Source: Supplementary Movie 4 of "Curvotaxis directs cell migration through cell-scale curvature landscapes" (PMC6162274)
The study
The authors make very smooth, edge-free surfaces shaped like two crossed sine waves (hills and valleys at the scale of a cell), replicate them in PDMS coated with fibronectin, and test whether and how adherent cells respond to variations in curvature.

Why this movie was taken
It is part of the time-lapse description of cells on the S3/30 surface (30 µm period, 3 µm amplitude). The cells are mouse mesenchymal stem cells (probably the C3H10T1/2 line), with no drug or knockdown mentioned. Live cells were stained with CellTracker Red and imaged as confocal Z-stacks; the movie shows their segmentation and tracking in a single panel. Nucleus in red, cytosol in white, both overlaid on the topography and outlined in white. Topography runs from blue (concave) to yellow (convex). Short coloured and white lines are probably tracks of nucleus and cell centres, but the legend does not say. The printed clock runs from 30 to 1170 min; its zero is not stated. Scale bar 30 µm.

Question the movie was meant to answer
How do the nucleus and the cell body move relative to the surface topography, and to each other, over time?

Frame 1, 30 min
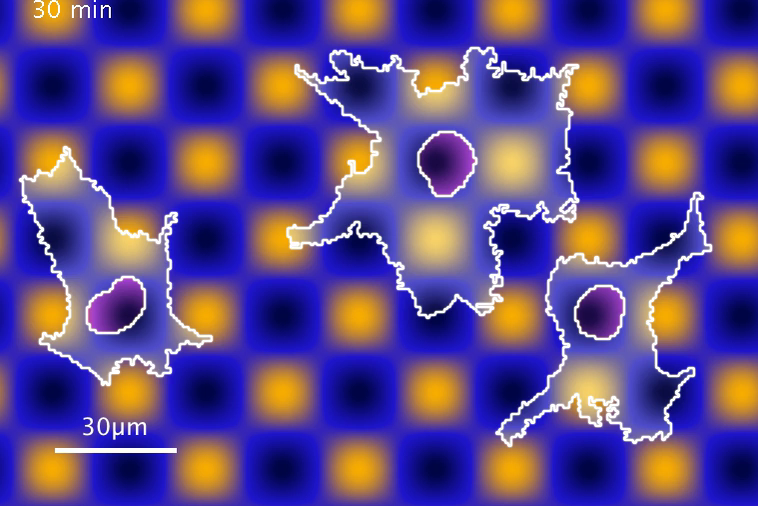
These are mesenchymal stem cells crawling on fibronectin-coated PDMS, a smooth landscape of cell-scale hills and wells with no edges to grip or follow. Each cell normally extends actin-driven protrusions, anchors them through integrins to fibronectin, and pulls with actomyosin. The nucleus, the largest and stiffest organelle, is coupled to this cytoskeleton through LINC complexes, so it feels both the pull of the adhesions and the push of the actin stretched over it. The experiment asks whether slopes only 3 µm high bias where the nucleus and the cell body go, and whether one leads the other.

At 30 min on the clock all three cells are already spread and multipolar, with inward-curved margins strung between extended arms, as expected of a contractile cell held at discrete adhesions. Each cell body straddles several hills and wells, and some arms reach up onto hills, so the cytoplasm is not confined to one curvature. Yet all three nuclei lie over concave wells, slightly off-centre and overlapping the slopes. Tension over the convexities may press the nucleus down into the wells, but three cells at one time could also coincide by chance. No motion can be judged yet; the test is whether nuclei stay in wells, or move from one to another, as the cell bodies migrate.

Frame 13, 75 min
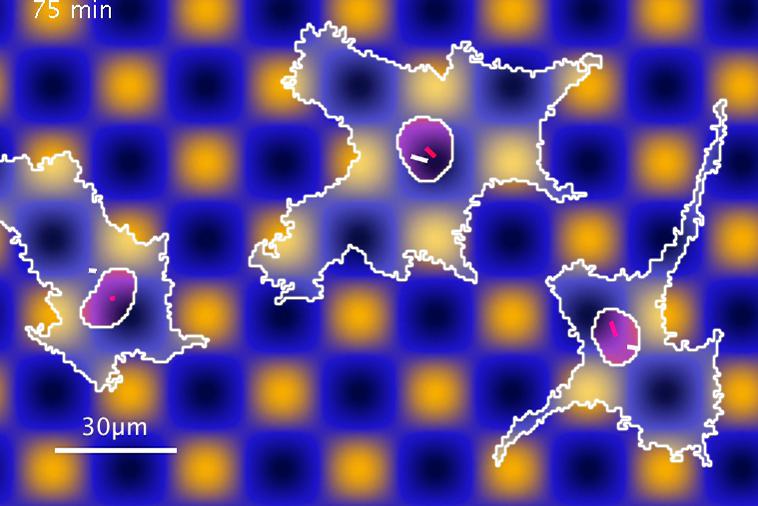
The cells are now remodelling their adhesions and polarising, and two nuclei have begun to move with them. The right-hand cell enlarges its lobe around the diagonally neighbouring well while its opposite arm stays attached and is drawn out long and thin. Its nucleus shifts about 7 µm toward that lobe, heading for the saddle between two hills rather than over a crest. The cell-body centre, if the white track marks it, lies ahead of the nucleus, as expected if protrusion and traction move the body first and actomyosin then drags the nucleus.

The central cell withdraws its lower arm and lower flank from two wells, so concavity alone does not hold cytoplasm. Its nucleus crosses its well from one slope to the opposite one, a similar distance, at about 3 µm per 15 min after 45 min. The left cell extends beyond the field, yet its nucleus barely moves. No nucleus has reached a new well, so guidance by curvature remains unproven.

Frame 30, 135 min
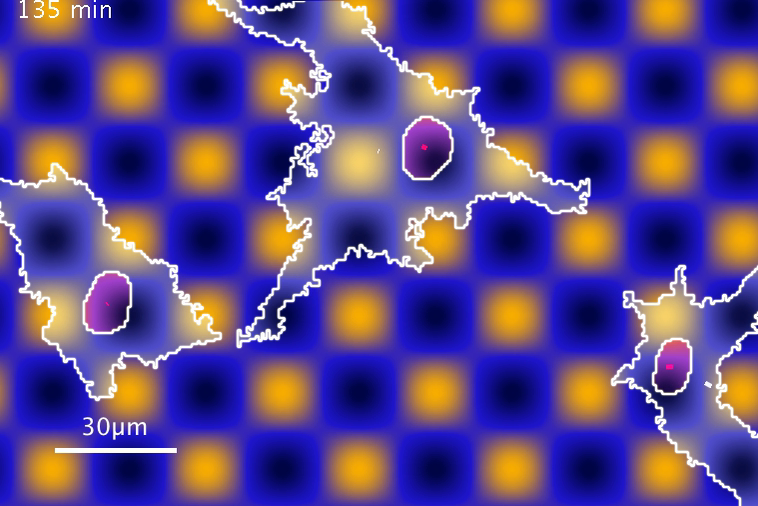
The right-hand cell completes the first well-to-well move of a nucleus. Its nucleus is on the saddle between two hills at 90 min, enters the diagonally neighbouring well by 105 min, and then slows sharply, still on the well's slope. The cell-body centre, if the white track marks it, leads throughout. The long lower tail has withdrawn by 90 min, and the upper thin arm and old well are vacated by 120 min, so rear adhesions probably released as front traction, transmitted through actomyosin and LINC, pulled the nucleus over. The nucleus looks narrower after arrival, perhaps from lateral squeezing.

The central cell shows the opposite: it extends up-left and drops its upper-right arm between 105 and 120 min, and its body centre drifts about 8 µm over the hour toward a hill, yet its nucleus stays put. The left nucleus also holds. Wells thus seem to retain nuclei while cytoplasm roams, although the saddle was also the direct path.

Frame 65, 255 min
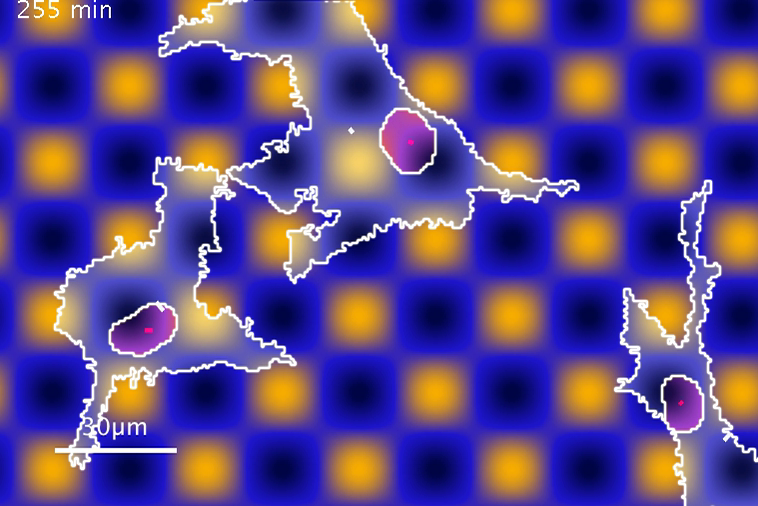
Every cell rebuilds its arms over these two hours, yet no nucleus leaves its well for another. Each shifts within its well toward the side where the white mark, if it is the cell-body centre, now lies. The left cell meets the tip of the central cell's long lower arm by 195 min, releases its upper-left arm, then from about 210 min fills the diagonally neighbouring well and reaches over a hill to touch the central cell again. Its nucleus, earlier almost still, crosses the well, fastest between 195 and 225 min at 3-4 µm per 15 min, and rotates from upright toward level, probably turned by shifting actomyosin pull.

The right-hand cell drops its lobe at the field edge by 210 min and stretches out a long arm behind its nucleus, which creeps about 10 µm across its well toward the body centre.

The central nucleus, which had held, drifts about 5 µm toward a saddle between hills rather than up the nearby crest. Wells therefore look like shallow, leaky traps that traction can overcome; none of the nuclei settles at the bottom.

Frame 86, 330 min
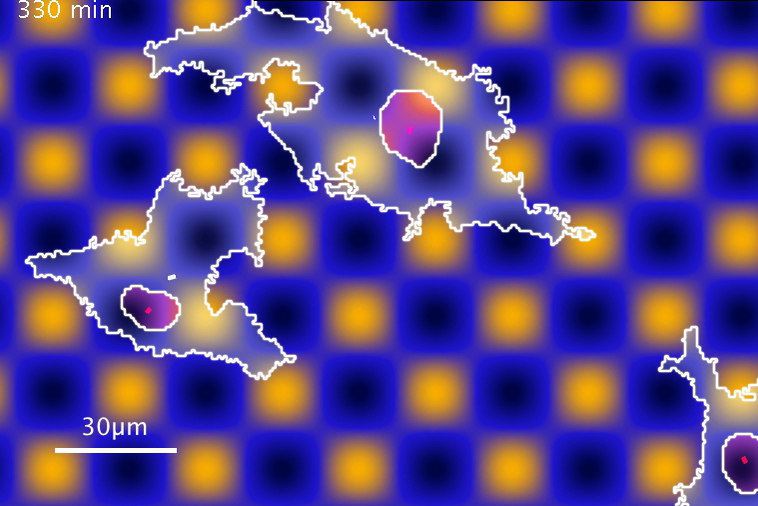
The right-hand cell makes its second well-to-well nuclear transfer. Its nucleus is near the saddle between two hills at 270 min, jumps about 11 µm onto the next well's slope by 285 min, then creeps to within about 2 µm of the bottom. This updates my remark that no nucleus settles. The body centre leads at first, but the nucleus has caught up by 285 min (part of the body lies out of view). The long rear arm retracts only after 315 min, so the nucleus did not need full rear release; front traction through actomyosin and LINC probably sufficed, with the well then helping to brake it.

The left and central cells separate by 270 min. The left cell drops its lower tail and fills the diagonal well, while its nucleus shifts only about 5 µm, rotates and looks dented, perhaps by actin cables. The central cell retracts its left flank and spreads over hills to the right; its nucleus edges about 3 µm uphill, broadening onto a convex flank. So nuclei are not strictly confined to concavities.

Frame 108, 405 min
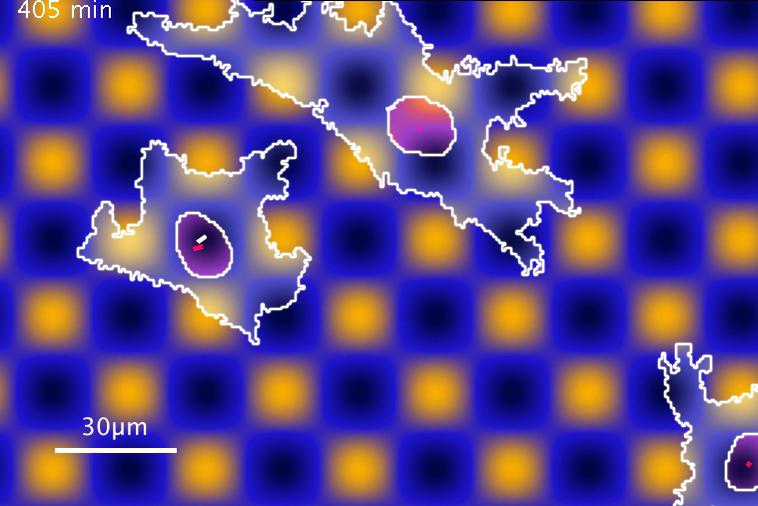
The left cell now carries its nucleus from one well to the diagonal neighbour, a net move of about 20 µm and the first time it has done so. Its long left arm reaches the field edge at 345 min and collapses by 360, as the nucleus speeds up toward the saddle. The nucleus lingers there, lapping onto a hill flank, while the cell margin clears most of the old well. It then moves about 9 µm into the new well between 375 and 390 min and slows within about 2 µm of the bottom. The body centre, about 10 µm ahead at the start, is caught by 390. Released rear adhesions probably let actomyosin pull the nucleus forward, with concavity aiding descent and braking. The nuclear dent is gone by 345, so the deformation was reversible.

The central cell withdraws its left flank and extends arms to the right, yet its nucleus stays between hill and well and merely broadens sideways. The right-hand nucleus holds near its well's bottom.

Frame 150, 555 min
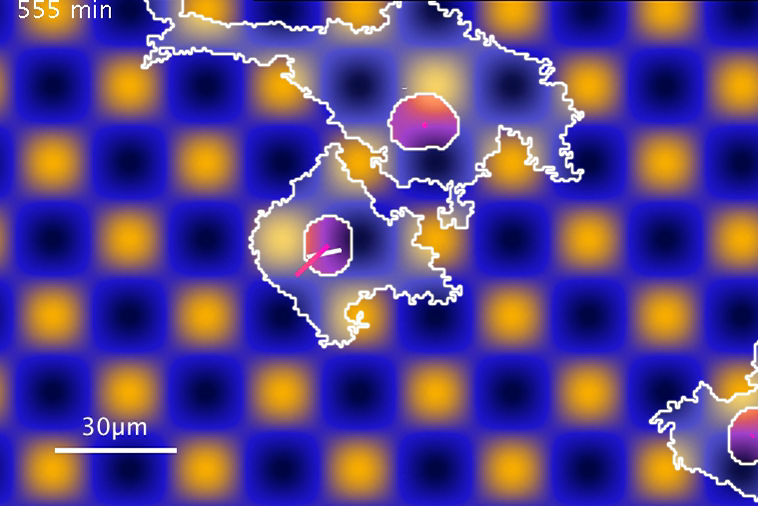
The left cell hops its nucleus through two wells in succession by switching direction, so a well slows a nucleus but does not hold it. It first pulls in its upper arms and fills the lower diagonal well; by 495 min its nucleus is on the saddle between two hills, and it slows on entering that well by 525. By then the cell has dropped its left tail and reached up toward the central cell, putting the apparent body centre about 8 µm ahead. Its nucleus then turns, moves about 10 µm per 15 min around a hill's flank, and by 555 lies on the slope of the next well. New traction probably redirects actomyosin pull on the nucleus, while curvature favours passage around crests.

The central cell rebuilds its right side into a broad front, yet its nucleus stays between hill and well, so bottoms are not the only resting places. The right-hand nucleus creeps about 7 µm uphill while its cell's upper arm retracts and after the arm has gone, which weakens my idea of braking by wells; the field edge hides the cytoplasm on its far side.

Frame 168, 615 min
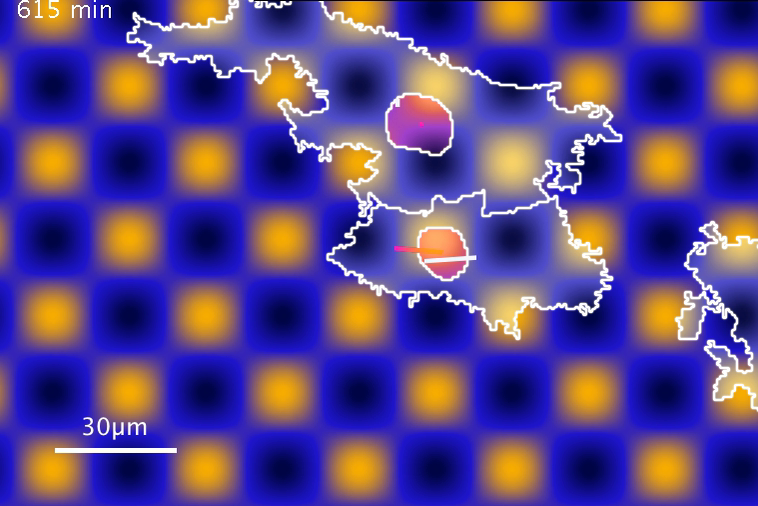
The left cell now drives its nucleus straight across a well and up the adjacent hill, so strong traction can override any pull toward concavity. Its nucleus passes the well's bottom between 570 and 585 min without pausing, at 5-6 µm per 15 min. It then speeds up on the climb, covering about 12 µm in the last 15 min and ending within about 4 µm of the crest. This corrects my suggestion that nuclei pass around crests: that route is at most a bias.

The cell broadens its front over the hill into the next well while its rear clears the old hill by 600 min. The apparent body centre stays ahead, its lead growing from about 5 to 8 µm, so front adhesions and actomyosin probably tow the nucleus uphill. Contact with the central cell may also steer it, since their margins abut along much of their length from about 570 min.

The central cell reshapes both flanks and covers another hill, yet its nucleus stays between hill and well. The right-hand nucleus leaves view by 600 min, so its path cannot be judged.

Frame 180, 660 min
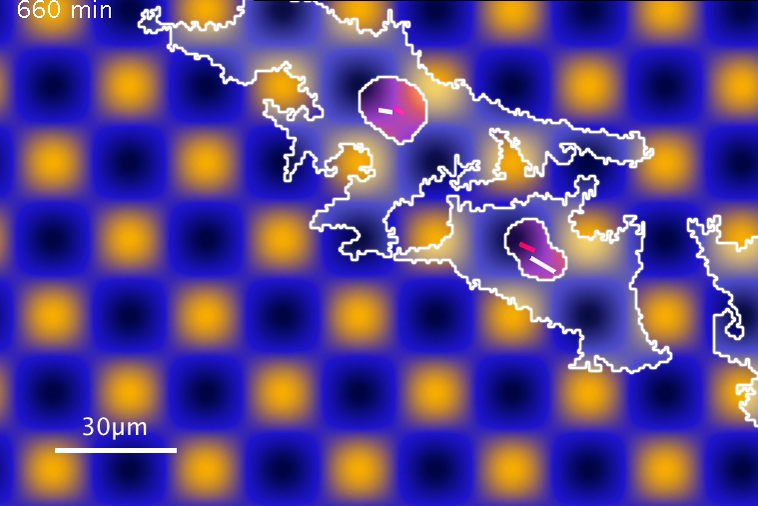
The left cell's nucleus does not rest on the hill. It drops about 12 µm down the far side by 630 min, then slows to 7 and 4 µm per 15 min as it passes the next well's bottom. Convexity is thus only transient here, consistent with wells aiding descent and braking, although a shrinking tow also fits: the apparent body centre's lead falls to about 4 µm by 645. The lead grows again as the front spreads toward the diagonal well. The nucleus elongates, becomes waisted and turns toward that front, probably squeezed by actin cables while adhesions pull it.

The central nucleus finally leaves its long-held slope, creeping about 7 µm over a saddle toward another well, with its body centre slightly ahead. Its cell draws back from the hill near the left cell but fills a well that cell vacated. The abutting margins part over much of their length and the two nuclei move apart, so contact inhibition of locomotion may contribute.

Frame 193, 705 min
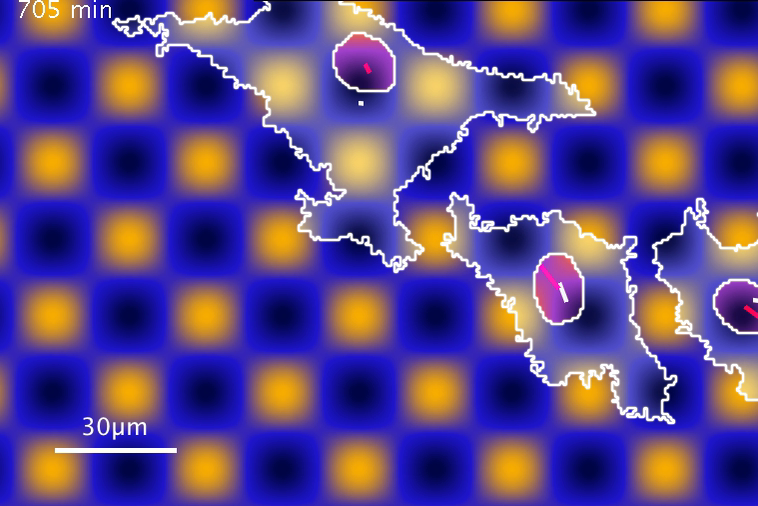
The two neighbours carry their nuclei apart into different wells, widening the gap between nuclei from about 49 to 73 µm as their touching margins separate. This strengthens the case for contact inhibition, though independent migration would look the same.

The central nucleus drops about 8 µm into its well by 675 min, slows to 2-3 µm per 15 min, then creeps past the bottom toward the upper hill. It now moves away from the apparent body centre, which lies about 10 µm behind it, so the body does not always lead. Its cytoplasm closes notches over two hill crests while its right arm shortens, although very thin cytoplasm there could have escaped segmentation.

The left cell's waisted nucleus rounds into an oval by 690 min and accelerates to about 7 µm per 15 min over the saddle as the front extends. The squeeze was therefore transient, and the nucleus gains on its body centre, cutting the lead from about 7 to 4 µm. The right-hand cell's nucleus re-enters view over a well; a wider recording of the same cells follows it without a break.

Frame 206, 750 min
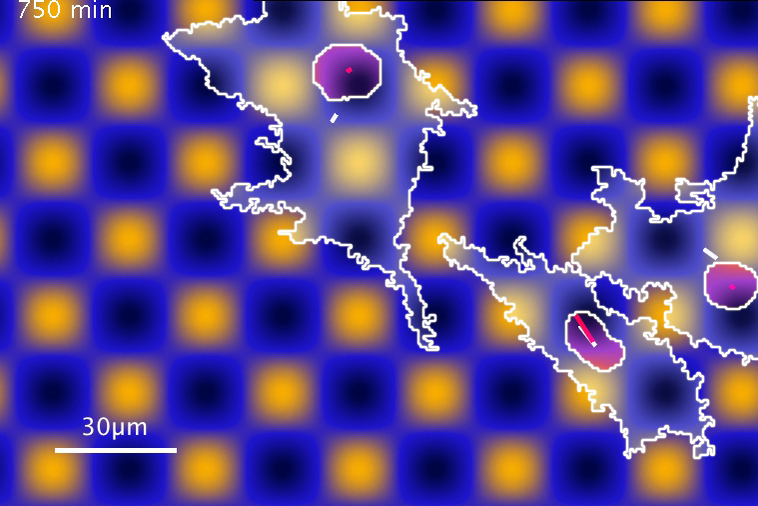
The left cell now drives its nucleus through another well, and its speed does not follow the slope alone. The nucleus advances about 4 µm per 15 min until it nears the bottom at 735 min, then covers about 8 µm as it leaves toward the saddle. It also narrows and turns along the cell's diagonal axis, as expected if actin cables squeeze it while front adhesions pull. It reaches the apparent body centre, so a large body lead is not needed for this exit.

The right-hand cell nears that cell at 720 min and touches it by 735. The left cell's flank recedes at the contact and its front extends obliquely away, but the two nuclei approach, from about 45 to 36 µm. Any contact inhibition is therefore local so far, and segmentation may misassign the shared margin.

The central cell withdraws its right arm and sends out new ones below. Its nucleus reverses its uphill creep, drifting about 5 µm sideways within its well toward the side where the body centre has shifted.

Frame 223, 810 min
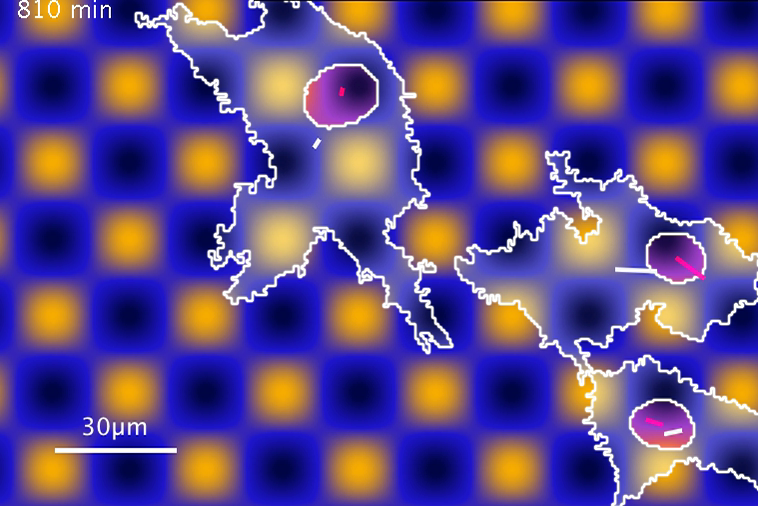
The two neighbours now exchange territory, and each carries its nucleus into a new well by a different route. The left cell's nucleus does not take the lowest path: it moves 7-9 µm per 15 min onto a hill flank and is indented by 780 min, then rounds up on entering the next well by 795 and slows to about 4 µm. Its long rear arm collapses only between 780 and 795 min, so the nucleus again advances before full rear release, probably pulled by front adhesions. The apparent body centre then shifts about 5 µm ahead, largely because that tail is lost.

The right-hand cell spreads into the vacated well and over neighbouring hills. Its nucleus creeps to the saddle by 795 min, then covers about 9 µm into the diagonal well, with the body centre about 15 µm ahead by 810. This looks more like one cell occupying freed space than mutual repulsion; their margins still touch.

The central nucleus drifts about 6 µm across its well toward its body centre.

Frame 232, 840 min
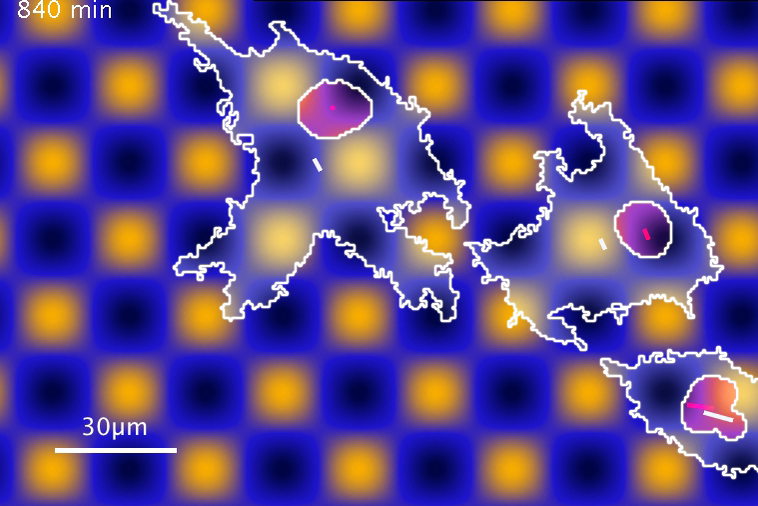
Two neighbours that had been touching now break contact, and their nuclei move apart from about 41 to 47 µm. Their margins still meet at 825 min but are clearly separated by 840, which reopens the case for mutual repulsion that I had played down. The right-hand cell's opposite tip also touches the central cell at 825 and parts from it by 840.

The left cell withdraws its trailing flank and drives its nucleus out of the well toward a hill flank at about 7 µm per 15 min. The nucleus becomes two-lobed, then deeply notched, probably bent by actin cables as traction pulls it, although segmentation may exaggerate this.

The right-hand cell pulls its rear fully into view. Its nucleus passes near the well's bottom by 825 min, having covered about 8 µm, then slows to 3 µm on the opposite slope. The body centre still leads by about 11 µm, down from 15, so concavity probably resists the tow.

The central cell releases its upper anchorage and extends arms around a hill. Its nucleus drifts about 4 µm toward a saddle, then stalls despite a growing body lead.

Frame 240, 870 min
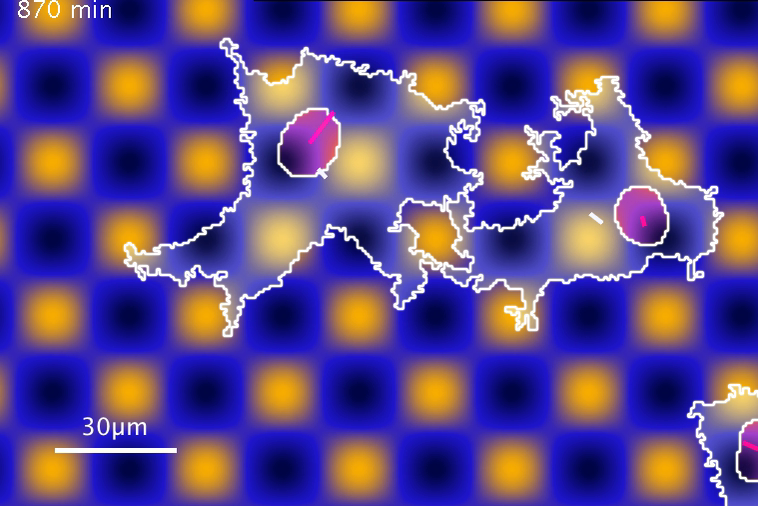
The central cell finally converts its body lead into nuclear movement. Its nucleus waits about 5 µm short of the saddle until 855 min, then moves about 10 µm past it onto the next well's slope by 870, turning from nearly crosswise to upright. The cell draws in its long upper arm and extends its lower-left one, so rear release probably freed actomyosin to pull the nucleus forward. The lead shrinks from about 14 to 8 µm, and the nucleus veers somewhat from the body centre toward the well, suggesting that curvature steers a tow set by adhesion.

The right-hand cell withdraws its lower tail and fills the well facing the central cell, touching it by 870. Its nucleus creeps only 3 µm while the body centre shifts about 7 µm, so it still resists the pull.

The original left cell, now at lower right, abandons a well. Its nucleus moves about 10 µm off the hill flank toward another well by 855, and no deep notch remains in the visible part; it is then cropped. Their widening separation remains compatible with repulsion.

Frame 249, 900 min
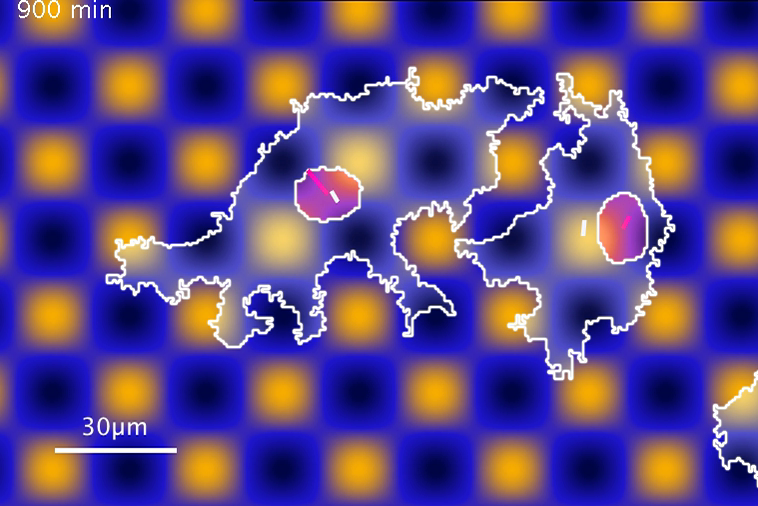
The central cell tows its nucleus steadily past a well instead of letting it settle. The nucleus advances about 7 µm in each 15 min, comes no closer than about 6 µm to the well's bottom, and by 900 min lies on the saddle leading to the diagonal well. It turns from upright to nearly crosswise while the apparent body centre's lead falls from about 8 to 2 µm. The cell meanwhile withdraws its upper-left arm and spreads on the opposite side, so release behind and traction ahead probably act together. This bypass weakens my suggestion that the well steered this nucleus.

The right-hand cell retracts its lobe from a well, extends downward and becomes narrower. Its nucleus elongates and creeps about 3 µm per 15 min onto a hill flank, toward a body centre still roughly 10 µm away; traction therefore overcomes any pull into the well, but slowly. The two cells no longer visibly touch, yet the central cell still advances toward its neighbour, so this separation is poor evidence for repulsion.

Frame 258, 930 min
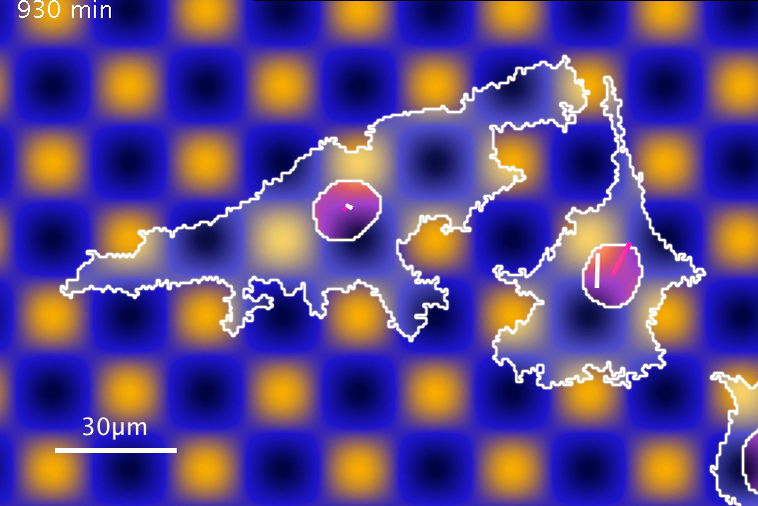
The right-hand cell swings its nucleus around a hill instead of over it. It converts its upper part into a thin, still-attached tail, vacating a well, while a broad front fills the lower well and laps onto surrounding hills. The nucleus first shifts about 4 µm along the hill's flank, slightly back toward its well, then covers about 9 µm to the saddle by 930 min, becoming rounder. The apparent body centre's lead halves from about 10 to 5 µm, so the redirected front probably tows the nucleus, with curvature favouring the saddle. The climb I read at 900 min was therefore short-lived.

The central cell withdraws its upper-left margin and lengthens arms at opposite ends. Its nucleus advances about 5 µm onto the next well's slope by 915 min, then nearly stops about 8 µm from the bottom, almost at its body centre. Opposing traction probably balances there, so concavity alone does not draw it down.

